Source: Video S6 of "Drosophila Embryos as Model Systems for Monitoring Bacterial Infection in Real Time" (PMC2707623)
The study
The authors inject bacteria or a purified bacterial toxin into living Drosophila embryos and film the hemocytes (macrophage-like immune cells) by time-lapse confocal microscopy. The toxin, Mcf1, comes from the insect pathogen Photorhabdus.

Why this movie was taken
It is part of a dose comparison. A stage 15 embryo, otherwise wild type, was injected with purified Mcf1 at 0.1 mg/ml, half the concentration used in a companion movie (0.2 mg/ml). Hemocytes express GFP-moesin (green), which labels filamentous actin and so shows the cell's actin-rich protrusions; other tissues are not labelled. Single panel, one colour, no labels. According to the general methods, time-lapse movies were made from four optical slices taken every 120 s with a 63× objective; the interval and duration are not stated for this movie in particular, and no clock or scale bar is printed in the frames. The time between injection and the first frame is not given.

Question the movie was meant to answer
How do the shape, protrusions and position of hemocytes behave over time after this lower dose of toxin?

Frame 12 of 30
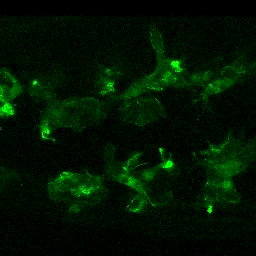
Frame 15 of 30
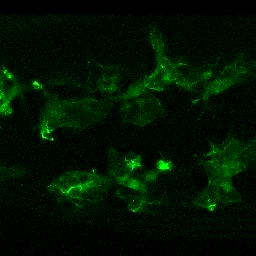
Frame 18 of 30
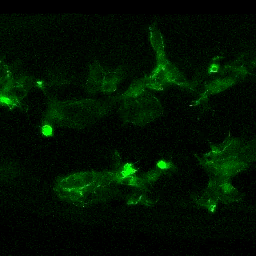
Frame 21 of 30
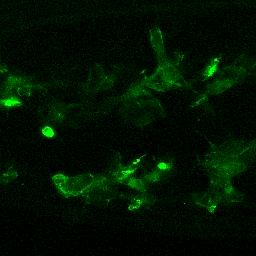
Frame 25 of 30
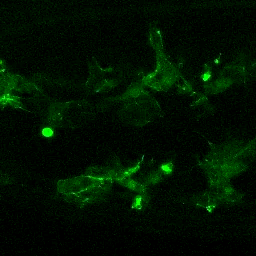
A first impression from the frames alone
A long-stable hooked actin tip switches in one step to a persistent ball as the cell's sheet dims. Seen: the hooked patch keeps its general form for about 17 frames, gains a bead at its tail tip from about frame 12, shortens by frame 17 and is a smooth saturated ball at frame 18. The ball stays at the same corner to the end. The sheet is dimmer from about frames 17-18 and continues to fade after the ball appears. Inference: this looks like a threshold event in one cell rather than ordinary ruffle turnover. The ball could capture actin or reporter from the sheet, or cell-wide contraction could cause both. A tip bead that shortens before the switch would be a useful precursor sign.

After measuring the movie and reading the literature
Frozen immune cell's corner suddenly becomes a ball
In one of about ten fly immune cells filmed after a low dose of a bacterial toxin, a hooked actin-rich corner that had held its form for 17 frames, and grown a bright bead at its tip, became a lasting bright ball within one frame while the cell's thin sheet faded and later partly came back.

What could not be tested comes first: this is one cell, in one embryo, in one colour, with a flattened stack and no control at matched brightness. Cause and mechanism are therefore inferred.

What is seen: in 1 of about 10 hemocytes (macrophage-like cells) after half-dose Mcf1, a hooked actin-rich corner keeps its form for 17 frames. It is not inert. From frame 9 a bead grows at the end of its tail, its peak rising from 43 to 200 where empty field averages 15. Between frames 17 and 18 the hook becomes a smooth saturated ball that stays in place to the end. Drift and duplicate frames do not explain it.

Measurement corrects the first reader. The corner brightens one frame before the shape changes, and the sheet begins to dim in that same interval by a similar amount. That match does not persist: the sheet goes on to lose about 21k while the clipped ball gains 5-7k. Part of the dimming is shared with other cells, and from about frame 26 the sheet recovers while the ball remains. The sheet's upper rim never moves, so it dims in place rather than withdrawing there; thinning and some focus change both remain possible. Capture of the sheet's actin is not supported, and GFP-moesin is not a pure actin measure.

Two other cells show a bright condensation beside a dimming lamella, one reversible. Dimming is about twice as common near condensations as elsewhere in S6 (18% against 9%), and not in S4 (6% against 10%), but the tiles are not independent. Against this, mismatched pairs correlate as strongly as matched ones, first differences for the hook are near zero, and a fourth candidate does not pair.

I favour local collapse of a protrusion in a living cell (about 50%). A phagocytic cup closing on unlabelled debris is the main rival: the ball's centre dims late, and hemocytes of this stage engulf this way. A small overlapping cell is not excluded.

The double-dose movie S4, viewed in full, has no such switch. The BSA movie S5 is too bright and mobile for a fair test. No dose or toxin claim follows.

The paper says of this movie only that cells ruffle and do not migrate, and reports puncta at the double dose. Abrupt lamella retraction is known in hemocytes. What is left as new is a single worked example with a graded precursor: modest interest.

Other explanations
(1) Phagocytic cup closing on unlabelled debris, about 25%. For: hook, persistent sphere, late dim centre; stage-15 hemocytes form cups and debris-grasping filopods. Against: no cargo visible, centre saturated at first. Untestable in one colour.
(2) Separate small cell or fragment at the corner that rounds up or dies, about 15%. For: sits at the sheet's very edge, brighter than any of it, sheet later recovers independently. Against: looks continuous with the sheet in frames 1-17. No membrane marker, so not excluded.
(3) Focus: about 7% for the ball; for the sheet a real partial contributor, since it dims in place and recovers, and reference cells dim too. Against as sole cause: relative edge sharpness does not fall (0.24-0.30 before, 0.32-0.63 after, noisy at low signal) and the Y-shaped cell keeps its signal. Full stacks are needed.
(4) Ordinary ruffle turnover alone, about 3%: the ball lasts 13 frames; the lower-left cap reverses within a few.

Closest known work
Nearest opened: PMC2707623, the same movie: ruffling without migration, and GFP puncta at double dose; it does not report the switch. PMC4398973 (opened, passages): hemocyte lamellae retract abruptly after tension builds on cell contact; same kind of sudden lamella change, but no lasting ball and no toxin. PMC7262594 (opened, passages): cups and filopods that engulf debris at stage 15; basis of rival 1; no long-stable hook or sheet dimming in passages read. PMC11802916 (opened, passages): Moesin moves rearward in lamellae and marks cortex, so GFP-moesin is not a pure F-actin measure. PMC10716152 (opened by keyword): Mcf1 structure; nothing on hemocyte actin returned. PMC9266650, PMC9300711 (abstracts only): a different Photorhabdus toxin, TccC3, aggregates actin. Left as new: one example of a stable hook with a growing tip bead turning into a lasting ball, after low-dose Mcf1.

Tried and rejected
Splicing, duplicates, drift: excluded. Fixed-box corner measure suggested gradual rise from frame 1; registration removed it. Actin conservation between sheet and ball: came out against beyond one frame. Corner/sheet correlation as evidence: rejected, mismatched pairs as strong. Rim retraction: not seen, rim fixed. Tail-tip shortening by frame 17: not seen in position. Blob count across movies: picks up saturated cell bodies in S5, S8-S10, so no dose comparison from it. Fourth candidate (upper-middle clump of lower cell): no inverse pairing.

